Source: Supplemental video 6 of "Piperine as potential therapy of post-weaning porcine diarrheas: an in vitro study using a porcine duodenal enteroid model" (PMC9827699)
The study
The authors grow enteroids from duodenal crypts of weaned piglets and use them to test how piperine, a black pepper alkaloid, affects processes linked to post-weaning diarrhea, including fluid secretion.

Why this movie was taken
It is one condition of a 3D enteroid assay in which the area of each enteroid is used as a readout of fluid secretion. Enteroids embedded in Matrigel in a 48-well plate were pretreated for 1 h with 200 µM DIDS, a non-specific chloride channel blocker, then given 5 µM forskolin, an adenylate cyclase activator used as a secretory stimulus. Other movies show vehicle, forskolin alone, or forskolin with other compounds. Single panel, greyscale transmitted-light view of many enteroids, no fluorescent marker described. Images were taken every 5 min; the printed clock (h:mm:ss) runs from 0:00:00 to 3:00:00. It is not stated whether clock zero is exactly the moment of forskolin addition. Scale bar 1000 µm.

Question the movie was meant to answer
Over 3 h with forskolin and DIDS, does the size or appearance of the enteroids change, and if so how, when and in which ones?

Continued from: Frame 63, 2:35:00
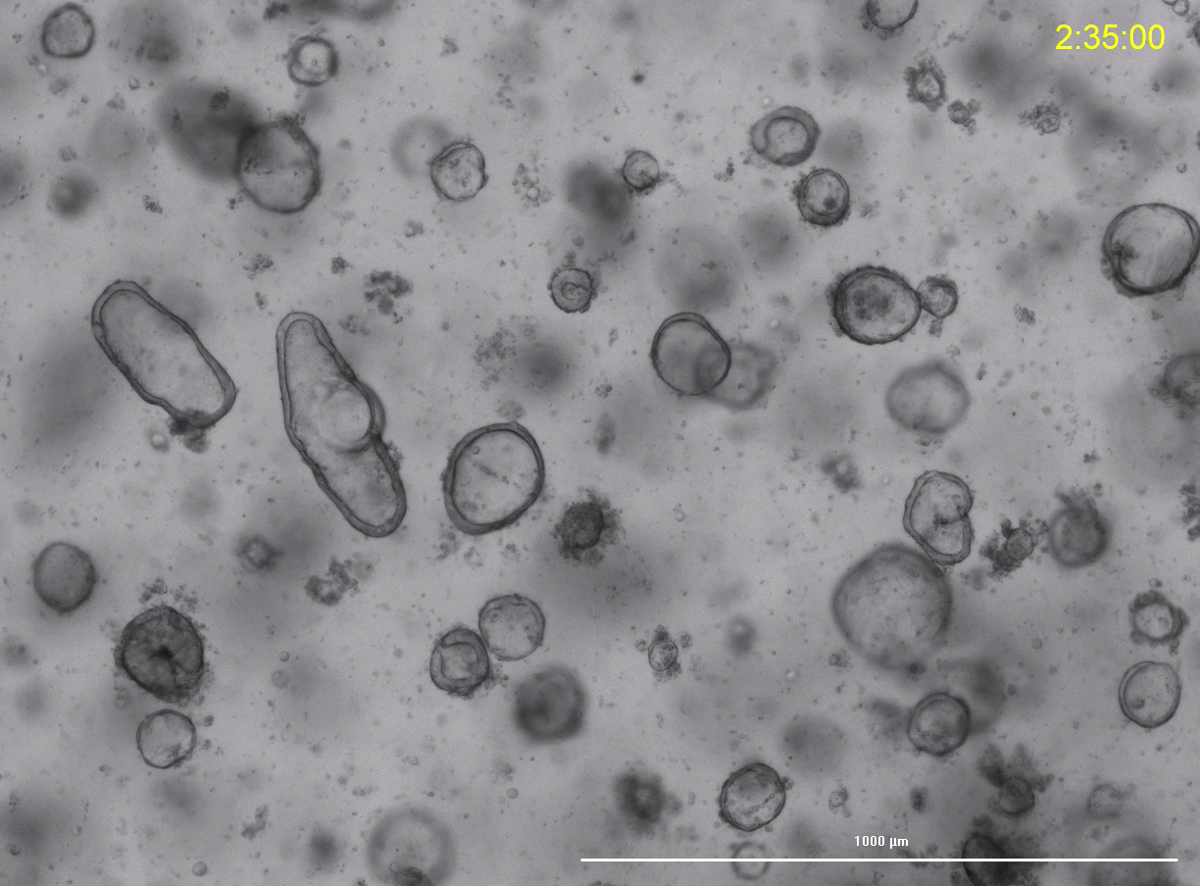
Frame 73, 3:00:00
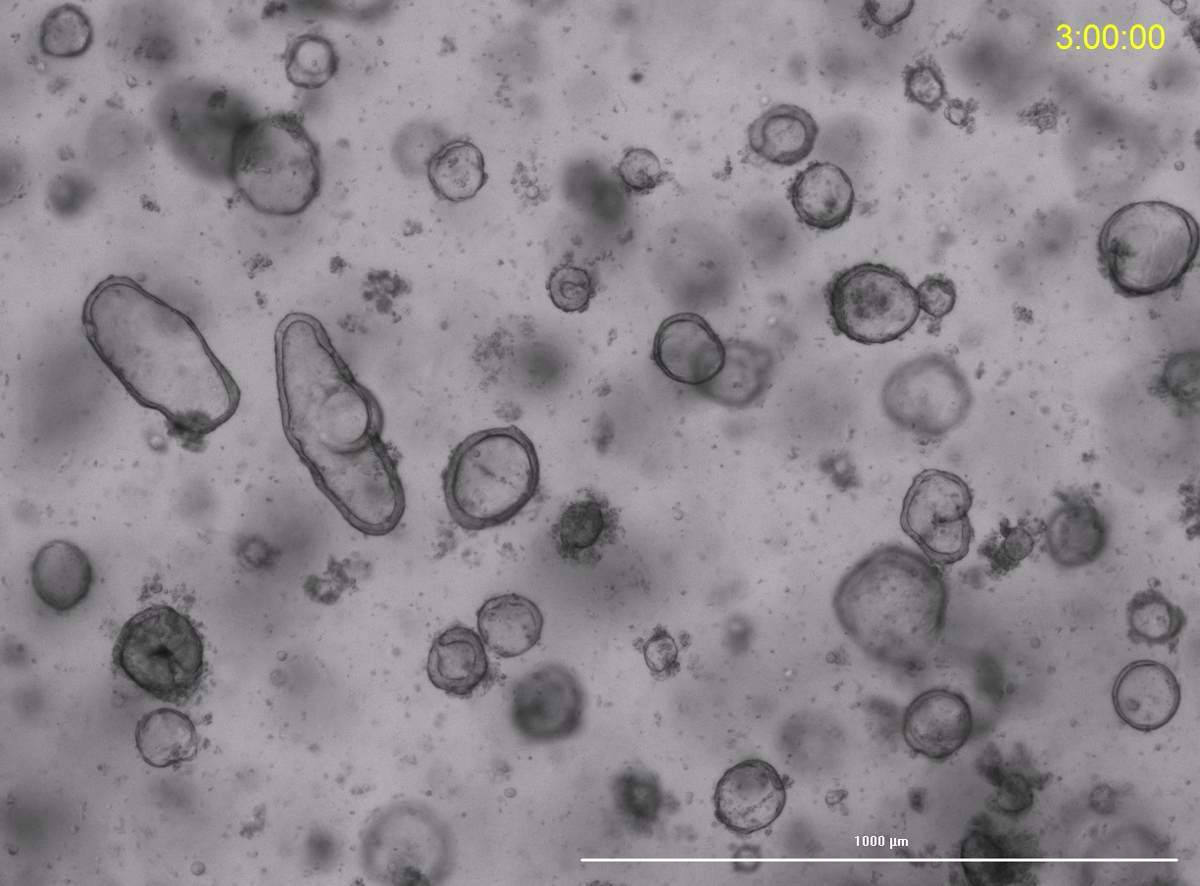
The epithelium still secretes against DIDS at three hours, as enteroids that had collapsed now refill. The left elongated enteroid widens progressively from about 138 to 163 µm at mid-body by 2:55, then slips back slightly by 3:00. The thin-walled one near the lower right edge shrinks until 2:40, to about 102 µm, then recovers to about 118 µm. The one above the dark-centred enteroid refills from about 95 to 110 µm, and the debris-collared one near the upper right now has a broad, clear lumen. Epithelia that have leaked repeatedly can therefore probably reseal and keep exporting anions, possibly through CFTR.

Others lose fluid. The central enteroid collapses from about 135 to 108 µm between 2:45 and 2:50, then refills to about 121 µm. The oval one falls to about 150 × 185 µm with a thicker wall, and the large round one contracts by about a tenth of its area.

Over three hours, then, most responsive enteroids swell early, then fill and leak asynchronously. The dark-centred one instead swells slowly throughout without a collapse, and the large dense one stays unresponsive. DIDS does not abolish secretion, but leakage makes final area an underestimate of it, so any partial inhibition needs many enteroids compared with forskolin alone, best over the early rise.

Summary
Forskolin should raise cAMP, so that chloride leaves the duodenal cells apically, probably through CFTR, drawing sodium and water into a sealed lumen. At 0:00 most lumens are small or collapsed, and at 0:05 there is no clear change. By 0:10 lumens open despite DIDS; by 0:15–0:35 outlines widen and walls thin, the oval enteroid growing from about 117 × 157 µm at 0:00 to 183 × 244 µm at 0:35. Enteroids then gain and lose fluid independently. The right elongated one deflates at 0:20–0:30, the left one at 0:35–0:40 and at least four more times, and the thin-walled right-edge one falls from about 132 to 100 µm at 1:25–1:30. Fast losses with wall thickening, then slower refilling, suggest leaks that reseal, though no breach is seen. Refilling continues to 3:00, when the left elongated enteroid is wide and smooth while the oval one remains below its peak. Area thus reports secretion minus leakage.

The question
Yes: many enteroids change size and appearance. Most responsive ones swell from about 0:10 to 0:35, as lumens clear and walls thin (0:00 against 0:35). Afterwards they diverge: the left elongated one and others cycle but end at up to two and a half times their starting area, the oval one partly deflates but ends about 50% above baseline, the dark-centred one swells slowly by two-thirds without a collapse, and the large dense one barely changes. The study's other movies help with the cause. Vehicle enteroids hold their outlines, so forskolin probably caused the swelling. With forskolin alone, lumens also open by 0:10 and enteroids show the same sudden losses and refills, so DIDS neither visibly delays secretion nor is needed for the cycling. One field per condition cannot exclude partial inhibition. The channel is not settled: CFTR is classed as DIDS-insensitive (PMC5449500), and opening looks delayed with GlyH-101, but enteroids swell readily with CFTRinh-172.

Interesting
1. The same enteroids collapse repeatedly. The debris-collared one near the lower edge loses its fluid at 0:50, 1:15 and 1:40, each time from a similar size, as if a pressure or stretch threshold opened its junctions; the epithelium could instead contract. Cycling is certain, leakage likely. Loss of fluorescent dextran from the lumen, with fast imaging and myosin inhibition, would separate these. Another debris-collared enteroid, clump-like from 1:25, reopens a lumen from about 2:10 that widens steadily to 3:00, so even a full collapse can reverse.

2. Filling reshapes the left elongated enteroid: its neck and bud, distinct at 0:35, merge into a smooth sac by 3:00. Pressure may unfold a crypt-like domain. In other intestinal organoids, lumen inflation opens bulged crypts but not fully budded ones (PMC11999871), which would make this an early bud. The shape change is clear, the domain's identity a guess. Staining for stem and Paneth-cell markers, and washing out forskolin, would test identity and reversibility.

3. The large dense enteroid hardly swells: its area stays within a few percent. It may lack CFTR, leak continuously, be packed with shed cells or have died. The non-response is clear, the cause unknown. Viability dye, CFTR and polarity staining, and a dextran leak assay would distinguish these.

